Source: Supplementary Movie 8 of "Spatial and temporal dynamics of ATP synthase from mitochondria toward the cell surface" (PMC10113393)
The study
The authors study how ATP synthase, normally a mitochondrial inner-membrane complex, comes to be found on the surface of cultured human lung cancer and neuroblastoma cells, using proteomics, gene-expression data and live and super-resolution imaging.

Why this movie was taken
It belongs to a live-cell assay of contact between mitochondria and the plasma membrane. A549 lung cancer cells express Mito-GFP (GFP with the mitochondrial matrix targeting sequence of cytochrome c oxidase subunit VIII; green, mitochondria), which the authors use to report on the inner membrane. The plasma membrane is stained with CellMask Deep Red (apparently magenta here). Bright-field is overlaid (grey) to show nuclei and cell boundaries. Single merged confocal panel; no drug treatment is mentioned. The methods give 2 frames per second; the related analysis covers 135 s, but the time span of this file is not stated. No clock or scale bar is visible.

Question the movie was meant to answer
How do individual GFP-labelled mitochondria, near the plasma membrane and away from it, behave over time in position and brightness, and is there any sign of fusion with the plasma membrane?

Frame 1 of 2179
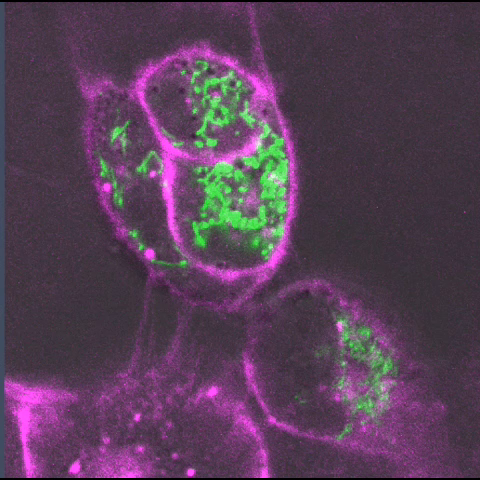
These A549 cells carry Mito-GFP in the mitochondrial matrix, so the reporter outlines the compartment enclosed by the inner membrane, where ATP synthase normally sits; it does not label the synthase itself. CellMask marks the plasma membrane. Mitochondria normally travel along microtubules, pause at tethers, and fuse and divide among themselves. The experiment asks whether some also reach the cell surface and merge with it, a possible route for ATP synthase. Fusion might show as a mitochondrion docking and then abruptly losing matrix GFP, although dimming could also come from bleaching or drifting out of focus.

At the start, the cells sit in a tight cluster and their mitochondria differ from cell to cell. Two closely apposed cells hold dense, bright networks of short tubules and beads, crowded to one side of areas that are probably nuclei. Their neighbour has only a few thin, separate tubules in this plane, some running beside its membrane. Another cell has a dimmer network beside its nucleus, and one shows no GFP, probably because it does not express the construct. CellMask spots inside cells are probably endocytosed membrane. Several mitochondria already abut the plasma membrane, but at confocal resolution, signals that touch or overlap show proximity, not fusion.

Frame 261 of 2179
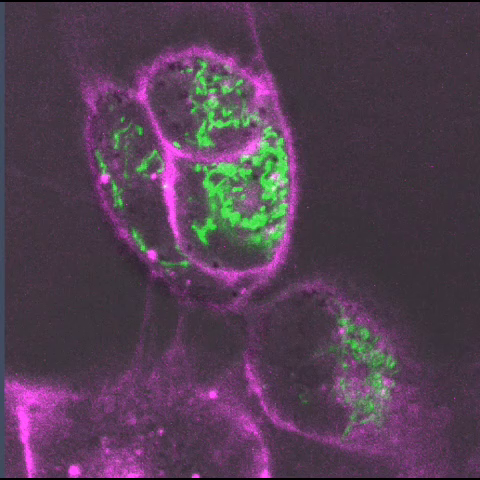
The mitochondria keep remodelling inside each cell while the cell outlines barely move, so the shape changes come from the organelles themselves, probably through motor-driven sliding and bending, perhaps with some fusion and fission. If the file keeps the 2 frames per second rate, this is about 130 s. In the sparse cell, the central cluster loosens into separate thin tubules, whereas the tubules beside its outer membrane stay close to where they were and keep their matrix GFP. That is what tethering or confinement in a thin cytoplasmic layer would give, and it argues against content loss there.

In the upper cell, two small mitochondria start side by side against the membrane shared with its neighbours. The slender tubule slides along the membrane, passes its shorter companion about halfway through and withdraws inward, while the companion stays as a bright spot. At the opposite end of the upper-lower boundary, a thin strand seems to link the networks of the two cells, then parts; its lower piece lies along the shared membrane before drawing back. Overlap in depth is likelier than a true bridge. In the lower cell, beads along the basal edge blur and fade gradually, probably leaving focus.

A small GFP spot overlapping the membrane between the sparse and lower cells stays bright throughout, as a docked mitochondrion that keeps its contents would.

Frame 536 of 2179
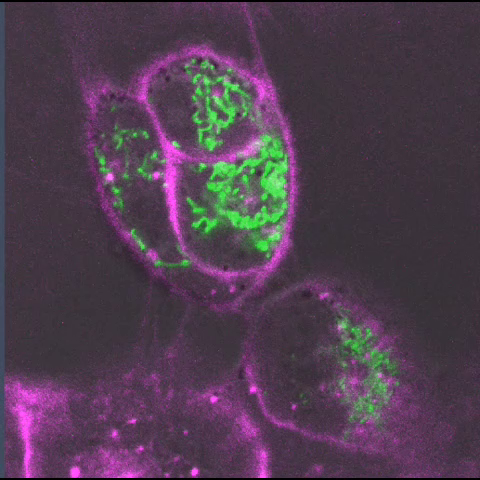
Mitochondria keep reshaping within each cell, while several beside the plasma membrane hold their position and matrix GFP. At 2 frames per second this interval would be about 137 s. In the sparse cell, the strand at the basal end keeps its place and sharpens, and the short mitochondrion in the upper cell, against the shared membrane, persists throughout. Their retention suggests tethering or confinement rather than content loss. Upper tubules along the sparse cell's outer membrane become beaded, probably by constriction or fission, though parts leaving focus would look similar.

The upper cell's network opens into longer loops, probably through sliding with some fusion between mitochondria. In the lower cell, the blurred basal region resolves into a bright cluster, supporting the earlier view that dimming there was largely focal. Farther in, a branch is remodelled and a slender tubule appears.

CellMask spots move into and out of view in the neighbouring cells and the crescent below the cluster, as endosomes would, without a clear rise in number. Diffuse GFP overlaps the end of the membrane between the upper and lower cells, where it looks broad and probably slants through the plane, and this overlap grows stronger. The rest of that membrane stays free of GFP, so mitochondria just above or below the slanting part are likelier than GFP released into the membrane, but one plane cannot settle it.

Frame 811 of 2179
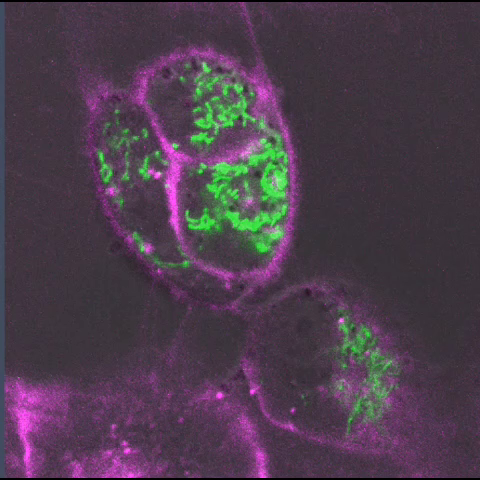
Mitochondria along the sparse cell's outer membrane now reshape rather than just hold position. The basal strand and the short tubule above it, separate at first, form a nearly continuous curved line by the end, as a nearby CellMask spot shifts along it. Sliding and end-to-end mitochondrial fusion could do this, but so could a gap coming into focus. Higher up, some beads give way to a tubule ending in a small loop, so the earlier beading was at least partly reversible, or focal, rather than lasting fission; the beads below dim.

The upper cell sends a slender branch toward the corner it shares with the lower cell, probably by motor-driven pulling, while its basal lobe draws back from the shared membrane. In the lower cell, mitochondria form a ring near the outer membrane, and the inner branch briefly curls into a loop.

The small mitochondrion at the shared membrane shrinks to a slightly dimmer spot late and begins to brighten again by the end, so it keeps its contents. The diffuse GFP over the slanting end of the upper-lower membrane stays about as strong as before and does not extend along that membrane, as released GFP would if it could diffuse there. I see no abrupt matrix-GFP loss, so contact still does not demonstrate fusion.

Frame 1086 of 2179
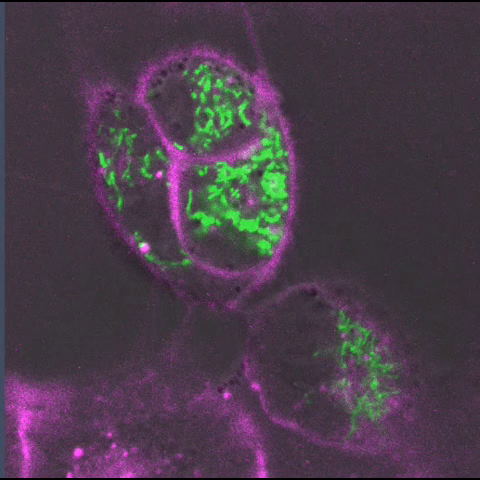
Mitochondria near the membranes keep extending, shortening and changing shape while retaining matrix GFP. In the lower cell, the inner branch's curl opens and straightens into a slender tubule parallel to the membrane shared with the sparse cell, probably through pulling along microtubules. It stays beside that membrane without visible GFP loss. The upper cell's corner-directed branch disappears early, consistent with retraction or focal change, and its network resolves into shorter curves and rings. Its basal lobe dims late, but the small mitochondrion at the shared membrane lengthens from a spot into a short rod and persists.

In the sparse cell, the outer-membrane loop opens, and a short tubule becomes clearer below it. A CellMask spot beside these mitochondria brightens, then fades; another persists against the basal strand, whose upper part shortens and breaks up. These are probably endosomes passing or pausing nearby, and their overlap with GFP does not show membrane fusion. Again, no mitochondrion abruptly empties into the plasma membrane.

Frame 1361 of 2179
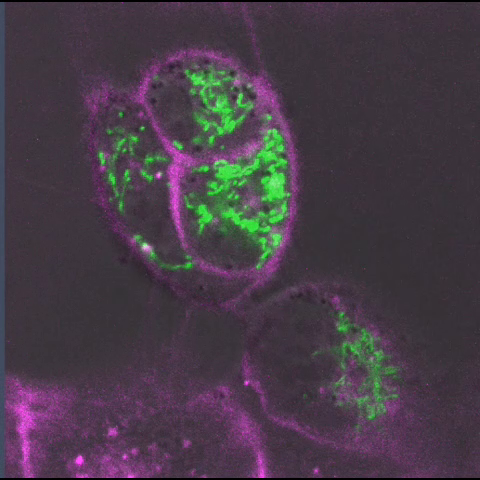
Mitochondria in the upper cell now join into longer tubules, those in the other two cells mainly stretch and rearrange, and those beside the membranes keep their matrix GFP. In the lower cell, the bright basal clump near the outer membrane gradually draws out into a slender tubule reaching toward the cell base, probably pulled by motors along microtubules. The inner tubule beside the shared membrane tilts and shortens toward its neighbouring cluster, which grows a short basal tail.

The upper cell's short curves and rings give way to longer, more joined tubules, consistent with mitochondrial fusion, though overlap in this plane could mimic it. Its small rod at the shared membrane persists. At the other end of that boundary, the diffuse GFP overlapping the slanting membrane weakens to about half over the second part of the interval. So gradual a fall fits mitochondria shifting in depth behind the membrane.

In the sparse cell, the upper part of the basal strand re-forms alongside the CellMask spot, so its earlier break-up was reversible or focal. GFP and CellMask overlap more there, suggesting close apposition with a probable endosome. Another spot brightens at the outer membrane, then fades. No mitochondrion visibly empties into the plasma membrane.

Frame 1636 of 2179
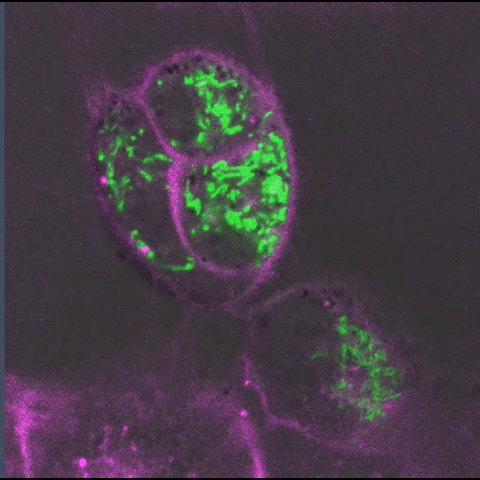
Mitochondria near the membranes now mostly withdraw or reorganise. The upper cell's small rod lies against the shared membrane early on, then rounds up, shifts slightly inward and fades to about 40% of its peak brightness, before returning midway through as a compact spot almost as bright as before. This is the closest event so far to the expected docking and dimming. However, the spot spreads as it fades and sharpens again as it recovers, which fits tilting or drifting out of focus better than emptying by fusion.

In the lower cell, the tubule that had reached toward the base breaks into beads and shortens, so that extension was reversible. Farther in, the cluster loses its basal tail and draws into a curved tubule beside the sparse cell, while the upper network resolves into longer, parallel strands, probably along microtubules. At the corner between upper and lower cells, a spot lengthens into a slender tubule, as the diffuse GFP over the adjoining slanted membrane nearly disappears for a time.

In the sparse cell, the CellMask spot on the basal strand becomes more distinct from the GFP, supporting apposition with a probable endosome rather than mixing. The GFP spot on its membrane with the lower cell remains in place.

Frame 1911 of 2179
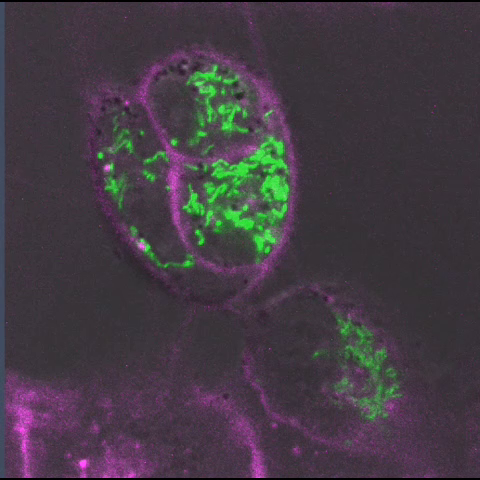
Mitochondria near the membranes persist while parts of their networks separate into short pieces. In the upper cell, the small mitochondrion near the shared membrane lengthens from a spot into a bright rod, then becomes a compact spot again in the second half, set slightly inward from the membrane. Recovery of both shape and brightness argues that its earlier fading was movement or tilting out of focus rather than emptying of the matrix. The network's basal lobe then loosens, leaving a short rod near the membrane shared with the lower cell, probably by fission, although an out-of-plane link could remain.

In the lower cell, a slender tubule extends basally midway through and ends as a separate short rod near the sparse cell, while the tubule at the upper-lower corner shortens.

In the sparse cell, a CellMask spot shifts from the outer membrane to beside the mitochondria, then moves along them, probably an endosome on microtubules. The other spot still abuts the basal strand, which stays bright. GFP does not visibly spread into the plasma membrane.

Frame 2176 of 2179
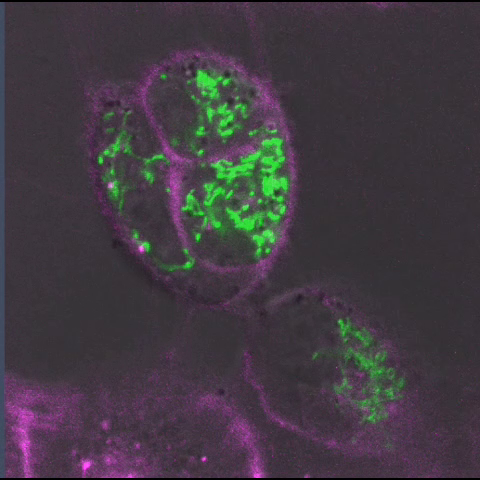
Mitochondria at the membranes keep repositioning to the end, and one dims again. The upper cell's small mitochondrion near the shared membrane fades stepwise to about 40% of its starting peak and stays faint. It also spreads as it dims, as it did before its earlier recovery, which favours leaving focus, although its fate is unresolved when the file ends. By contrast, the GFP spot on the membrane between the sparse and lower cells stays bright, having kept its place since the start. The lower cell's separate basal rod rounds up close to the membrane facing the sparse cell, lengthens, then shortens again, still bright.

In the upper cell, mitochondria near the top gather into a dense clump while the rest shorten, and a small one persists beside the outer membrane after appearing there. In the sparse cell, a bead at the outer membrane lengthens and joins a longer tubule, by fusion or overlap. The basal strand thins between its corner end and the part beside the CellMask spot. The other spot moves basally, backs up, then moves basally again, like an endosome switching motors.

Across the movie, proximity is common, but I see no clear emptying of matrix GFP into the plasma membrane. Brief or partial fusion cannot be excluded.

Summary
In these A549 cells, Mito-GFP marks the mitochondrial matrix and CellMask marks the plasma membrane and, probably, endosomes derived from it. Mitochondria slide, bend, join and divide within nearly stationary cells, probably driven by microtubule motors and fusion and fission proteins, none of which is labelled. Times below assume that every frame is a separate exposure at 2 frames per second (about 18 min in total). The file does not confirm this; it holds at least 545 separate exposures, or 4.5 min at that rate.

From frame 1 to 536 (0–4.5 min), the sparse cell's central cluster loosens while its basal strand stays beside the membrane. From 536 to 1086 (4.5–9 min), the lower cell's inner branch curls and straightens, and the upper cell's loops resolve into shorter curves and rings. From 1086 to 1636 (9–13.6 min), the upper cell's network joins, then reorganises, and the lower cell extends and withdraws a basal tubule. From 1636 to 2176 (13.6–18 min), the upper cell's small membrane-adjacent mitochondrion brightens and then dims, while other mitochondria there cluster. Membrane proximity thus coexists with reversible remodelling and retained matrix GFP.

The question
Partly. The movie answers clearly that mitochondria near and away from the membrane change shape, position and brightness. Two membrane-adjacent examples keep their GFP from frame 1 to 2176: the sparse cell's basal strand, and a small spot that overlaps or touches the membrane between the sparse and lower cells. The best candidate for content loss is the upper cell's small mitochondrion, which fades to about 40% around 1411–1490, returns by 1521, is a bright rod again by about 1720, then dims from about 1950. It spreads each time it dims, favouring movement in depth over emptying; its final fate is unresolved. Diffuse GFP also overlaps the slanting end of the upper-lower membrane, strongest around 465–820 and largely gone by 1521. It never extends along that membrane and fades gradually, so it is probably out-of-focus mitochondria, but one plane cannot prove that. I see no abrupt GFP loss coupled to GFP spreading into the membrane. Fusion is therefore not demonstrated, but brief or partial fusion cannot be excluded, and a matrix marker cannot show inner-membrane protein transfer.

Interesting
1. A CellMask spot repeatedly abuts the sparse cell's basal strand (frames 1086, 1636 and 2176). This could be a lasting endosome–mitochondrion contact; in erythroid and epithelial cells, such contacts are described as a transferrin "kiss-and-run" mechanism (PMC11128011). Proximity is clear, contact is moderately likely, and function is unknown. Rab5, Rab7 or LAMP1 labels with 3D super-resolution or a proximity reporter would test it.

2. The sparse cell's outer membrane seems to continue beneath the lower cell, leaving a crescent of cytoplasm around it (all frames shown). This could be early cell-in-cell engulfment, or simply overlapping cells. Confidence is low. Z-stacks, differently labelled cells and ROCK inhibition, which attenuates entosis (PMC7026421), would distinguish them.

3. Thin CellMask-positive strands reach from the cluster toward the neighbouring cell at frame 1 and are barely visible by 1086. They could be retraction fibres or tunnelling nanotubes. Their contrast falls by about two-thirds while CellMask elsewhere falls by roughly 30–45%, so general fading explains much of the loss, with thinning or a focus change possible for the rest. Confidence in their identity is low. Actin labelling, z-stacks and fresh dye would help; mitochondria entering them would suggest transfer between cells.

